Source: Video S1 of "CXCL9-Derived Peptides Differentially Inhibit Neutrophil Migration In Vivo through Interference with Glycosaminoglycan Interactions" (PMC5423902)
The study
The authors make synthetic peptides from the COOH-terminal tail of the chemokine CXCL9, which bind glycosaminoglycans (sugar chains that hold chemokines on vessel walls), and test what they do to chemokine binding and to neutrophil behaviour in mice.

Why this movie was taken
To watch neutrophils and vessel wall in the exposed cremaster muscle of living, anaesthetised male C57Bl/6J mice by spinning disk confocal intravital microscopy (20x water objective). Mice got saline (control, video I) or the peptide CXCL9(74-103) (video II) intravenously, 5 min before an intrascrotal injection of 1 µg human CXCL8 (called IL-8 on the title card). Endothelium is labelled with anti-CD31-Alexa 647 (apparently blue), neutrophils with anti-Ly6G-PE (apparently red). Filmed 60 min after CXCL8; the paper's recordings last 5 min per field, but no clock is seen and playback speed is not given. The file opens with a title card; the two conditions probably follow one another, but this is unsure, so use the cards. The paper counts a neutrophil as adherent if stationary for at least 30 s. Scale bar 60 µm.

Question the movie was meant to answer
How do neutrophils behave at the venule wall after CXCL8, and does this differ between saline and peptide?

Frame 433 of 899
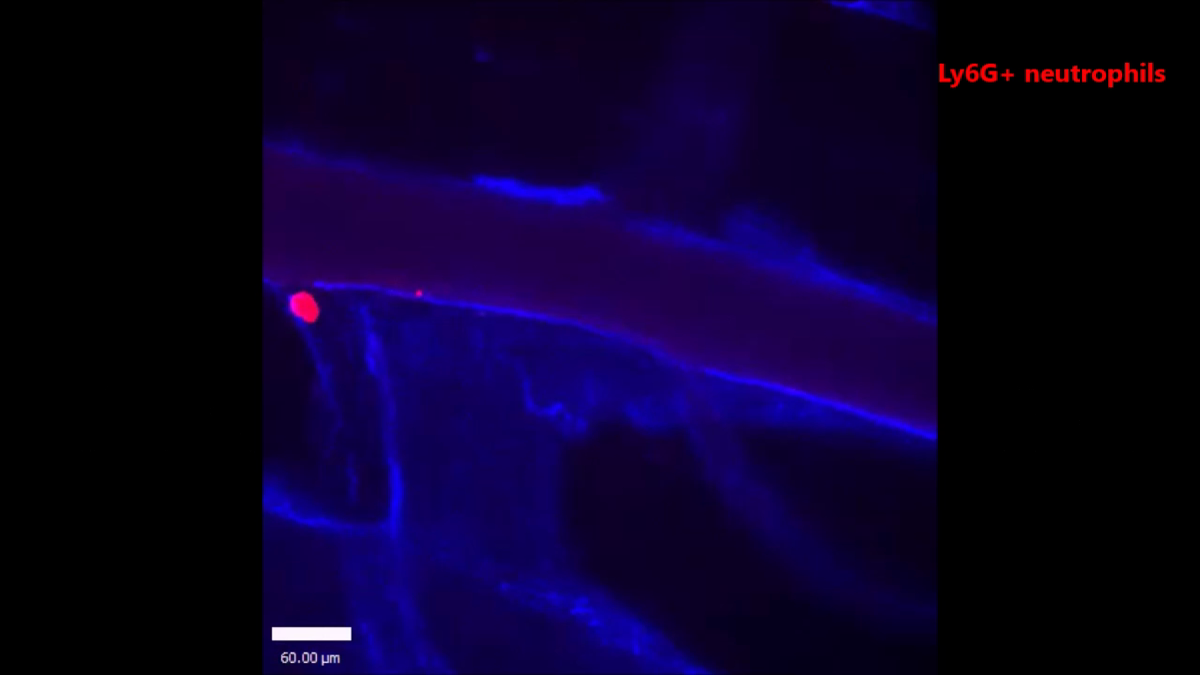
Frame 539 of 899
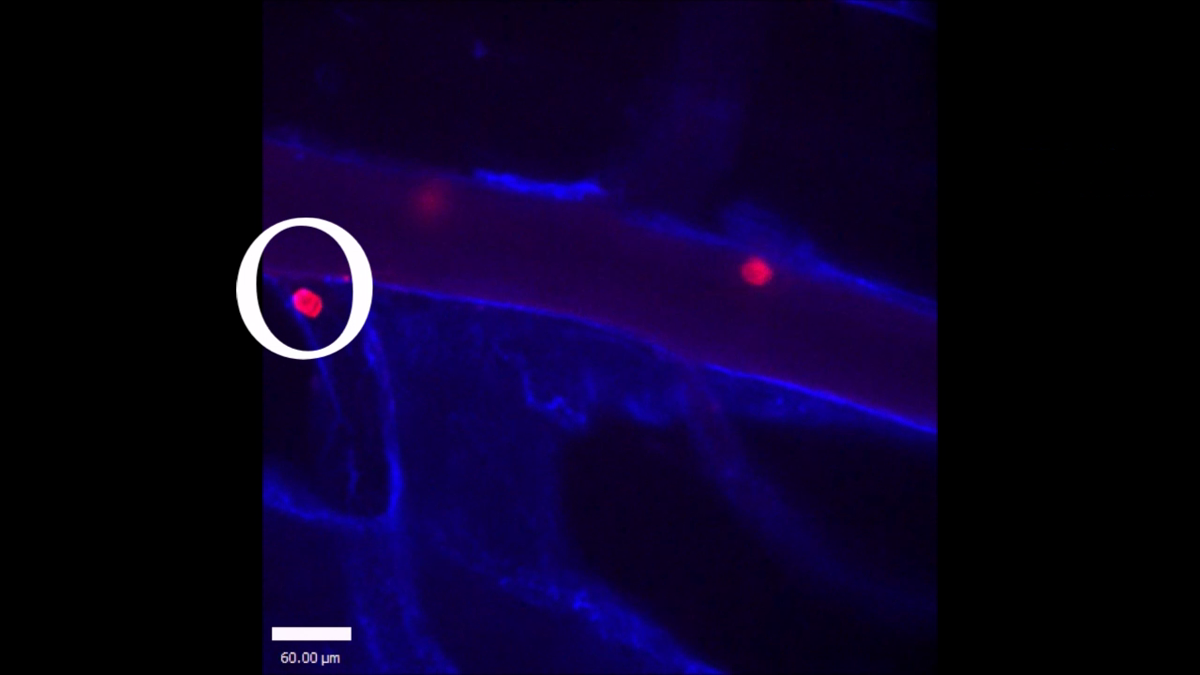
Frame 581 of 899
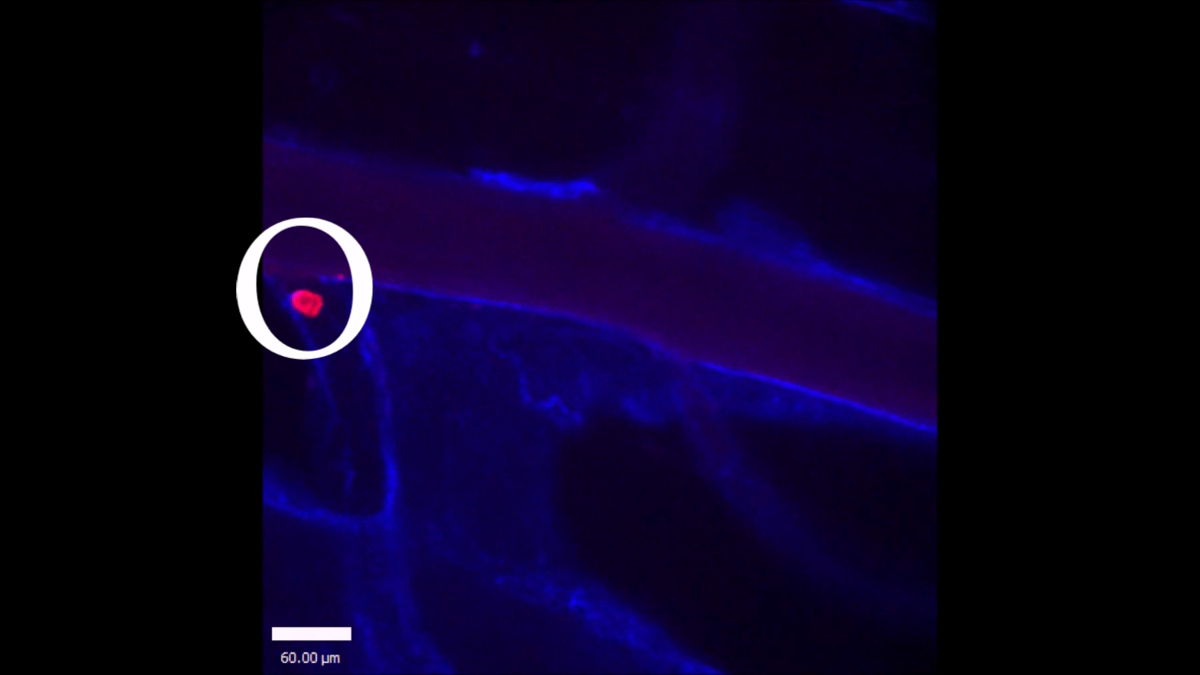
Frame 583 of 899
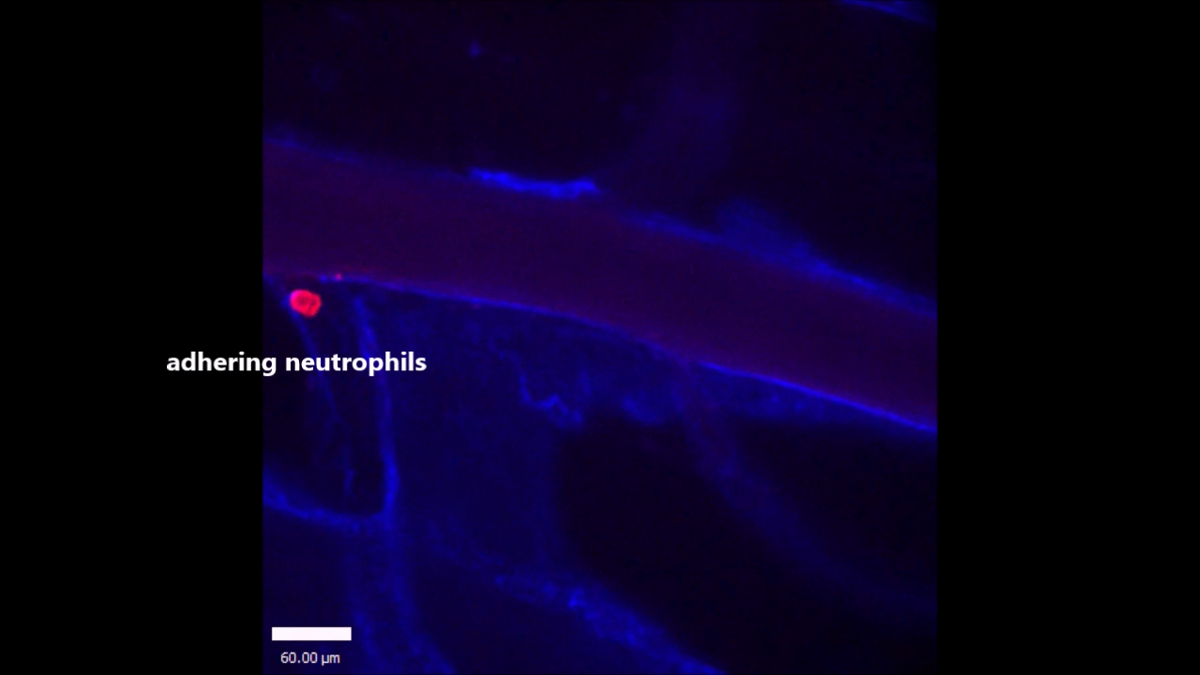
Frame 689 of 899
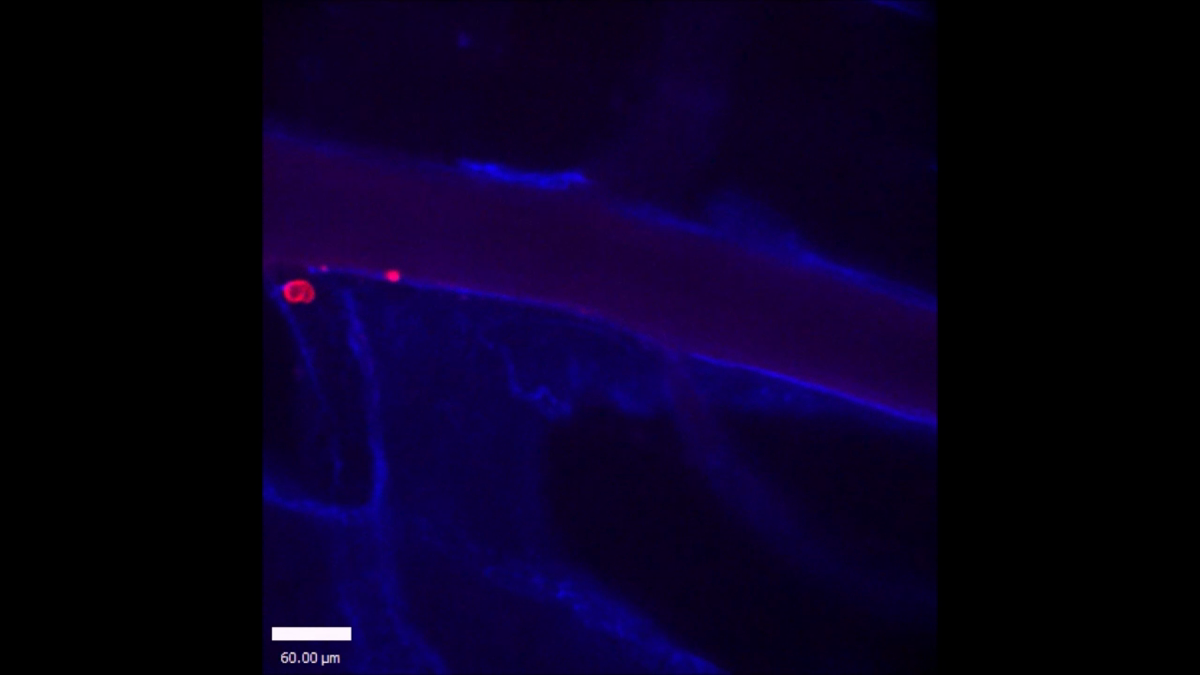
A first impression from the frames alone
Several Ly6G-labelled objects of different size slow at the same place beside the branch mouth. Seen: the tiny speck travels quickly (roughly 20 µm from frame 433 to 445), then more slowly, and becomes fixed by about frame 539 beside the branch mouth. The 8 µm body later brakes from about 40 to 20, 10 and 2 µm per image just past the speck and is then gone. A round neutrophil also shortens its steps there, though a second fragment is swept away. The held body lies at the same site. Inference: this short stretch is either a low-shear pocket made by the junction or a local adhesive patch that the peptide did not block. Graded slowing of objects so different in size favours local flow, while fixation of the speck requires attachment. A junction effect would mean residual holding says little about chemokine display.

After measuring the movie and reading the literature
Neutrophil pieces slow near a vessel side-opening
In one vessel of one peptide-treated mouse, four of four labelled objects moving along the wall (a neutrophil, two pieces and a tiny speck) slow on approach to or beside the same side-opening, but slow steps also occur elsewhere and the cause was not tested.

What could not be tested comes first: the movie has no wall-shear measurement, no stain for adhesion molecules and only one such opening in one vessel. No clear lumen cell was near the mouth during the two main braking events, so a brief pause of the whole flow is not excluded.

The movie asks whether a CXCL9 tail peptide stops neutrophils sticking to venules after CXCL8. The first reader saw several Ly6G-labelled objects slow near one side-opening in the peptide mouse, and proposed a low-shear pocket or an adhesive patch.

The slowing is there. Four of four wall-moving objects slow on approach to or beside the opening, where the wall ends in a lip. A body about 9 µm across steps 41, 28, 18, 11, 7 and 2 µm per image and is then gone. A neutrophil drops from 89 to 15 and speeds up. A fragment has one slow step of 17. A speck ends about 11 µm upstream of the lip and stays while the larger body passes over it, so it is probably attached.

The account of the speck needs correction. It was not fixed by frame 539. It stood for ten images 35-38 µm upstream, shifted as a neutrophil and fragment passed, then crept until about frame 643.

Is the place special? Possibly. For neutrophil and body together, 4 of 7 steps at the mouth are under 15 µm, against 4 of 26 elsewhere; p is 0.008 by shuffling and 0.044 when serial order is kept, but neither object is significant alone by the stricter test and the site was chosen after seeing the data. Against it, the body nearly stopped twice far upstream, an equally slow run somewhere on its path is unremarkable (p=0.16), the second branch shows no significant slowing, and a speck in the saline vessel also slowed where no branch is evident. The branch shows almost no plasma signal, so flow through it cannot be assumed.

I favour intermittent rolling and tethering with some extra slowing near the opening, cause unknown (about 0.5). Flow and stickiness cannot be separated.

The paper counts only adherent cells; searching its text found no rolling, fragment or junction result. The nearest opened work shows neutrophil vesicles collecting at disturbed-flow arterial sites; Ly6G particles in cremaster are also known. As a side point, Fig. 8B(iv) appears to be this field but is labelled 3 µg CXCL8 against 1 µg in the video, and the vessel is branched although Methods specify unbranched venules.

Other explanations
1) Low-shear pocket made by the junction, about 0.3. For: 4 of 4 objects of different size slow near the mouth; pooled p 0.008-0.044 (2 objects, 7 steps); lumen cells in that bin step 39.6 µm (n=3, other times). Against: near-stops at x≈807 and 863 with no opening evident; the speck's first stop is well upstream; the second branch gives no significant slowing (p about 0.31, 5 steps); the control speck. The branch interior has almost no red plasma signal (R 14.7 and 11.5; lumen about 29, tissue about 12, branch 2 17.2): it may be unperfused or out of plane. Needs near-wall velocimetry, not possible here.

2) Adhesive patch spared by the peptide, about 0.12. For: the speck stays while a larger body passes over it. Against: 3 of 4 objects leave or vanish; the held body is below the wall line, not on the track; the speck stood at two different places. Needs P-selectin, ICAM-1, heparan sulphate and CXCL8 stains, absent here.

3) Artefact or whole-flow pause, about 0.08. Pauses at the mouth events are not excluded. Drift and edge clipping cannot explain the body's 41-to-2 µm series. Disappearance of the body may be ordinary exit: 45 px in one image is within its earlier range.

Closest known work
Nearest: PMC6954269 (opened, passages): neutrophil microvesicles adhere preferentially at disturbed-flow arterial sites in mice. Same: geometry-linked deposition of neutrophil particles. Differs: aorta, hypercholesterolaemia, fixed tissue.
PMC11031483 (opened, passages): putative Ly6G+ microparticles in cremaster vessels of endotoxemic mice. Same particles, label and tissue; no slowing at junctions in the passages read.
PMC8636484 (opened, passages): low velocity at the carina of large-vessel bifurcations allows tumour cells to arrest; adhesiveness is also needed, as PBMC did not arrest.
PMC6008471 (opened, passages): wall leukocyte adhesion peaks just after venule-like expansions in vitro.
PMC4928115 (opened, passages): rolling neutrophils jump forward when a tether breaks, a possible basis for the jumps.
Left as new: only a live view of several objects in one cremaster venule slowing near one opening, without a cause.

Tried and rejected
My own first reading that braking elsewhere was about as common as at the mouth: rejected by counting, 4 of 7 against 4 of 26. Speck fixed at 539: rejected. Pure drift as cause of the creep: rejected, though its size is uncertain by 3-4 µm. Global pause: rejected for the body's slowing at 661-671, not testable for the mouth events. Caption and circle pixels give false detections in frames 523-641. Lumen tracks merge neighbours at 545-565 and 825-855, so lumen medians are rough. Control-field drift estimates are noisy by 2-3 px. Searches 14-19, 25, 26 and 29 found no cremaster study of neutrophil fragments braking at a branch mouth; only open-access titles and abstracts were searched.

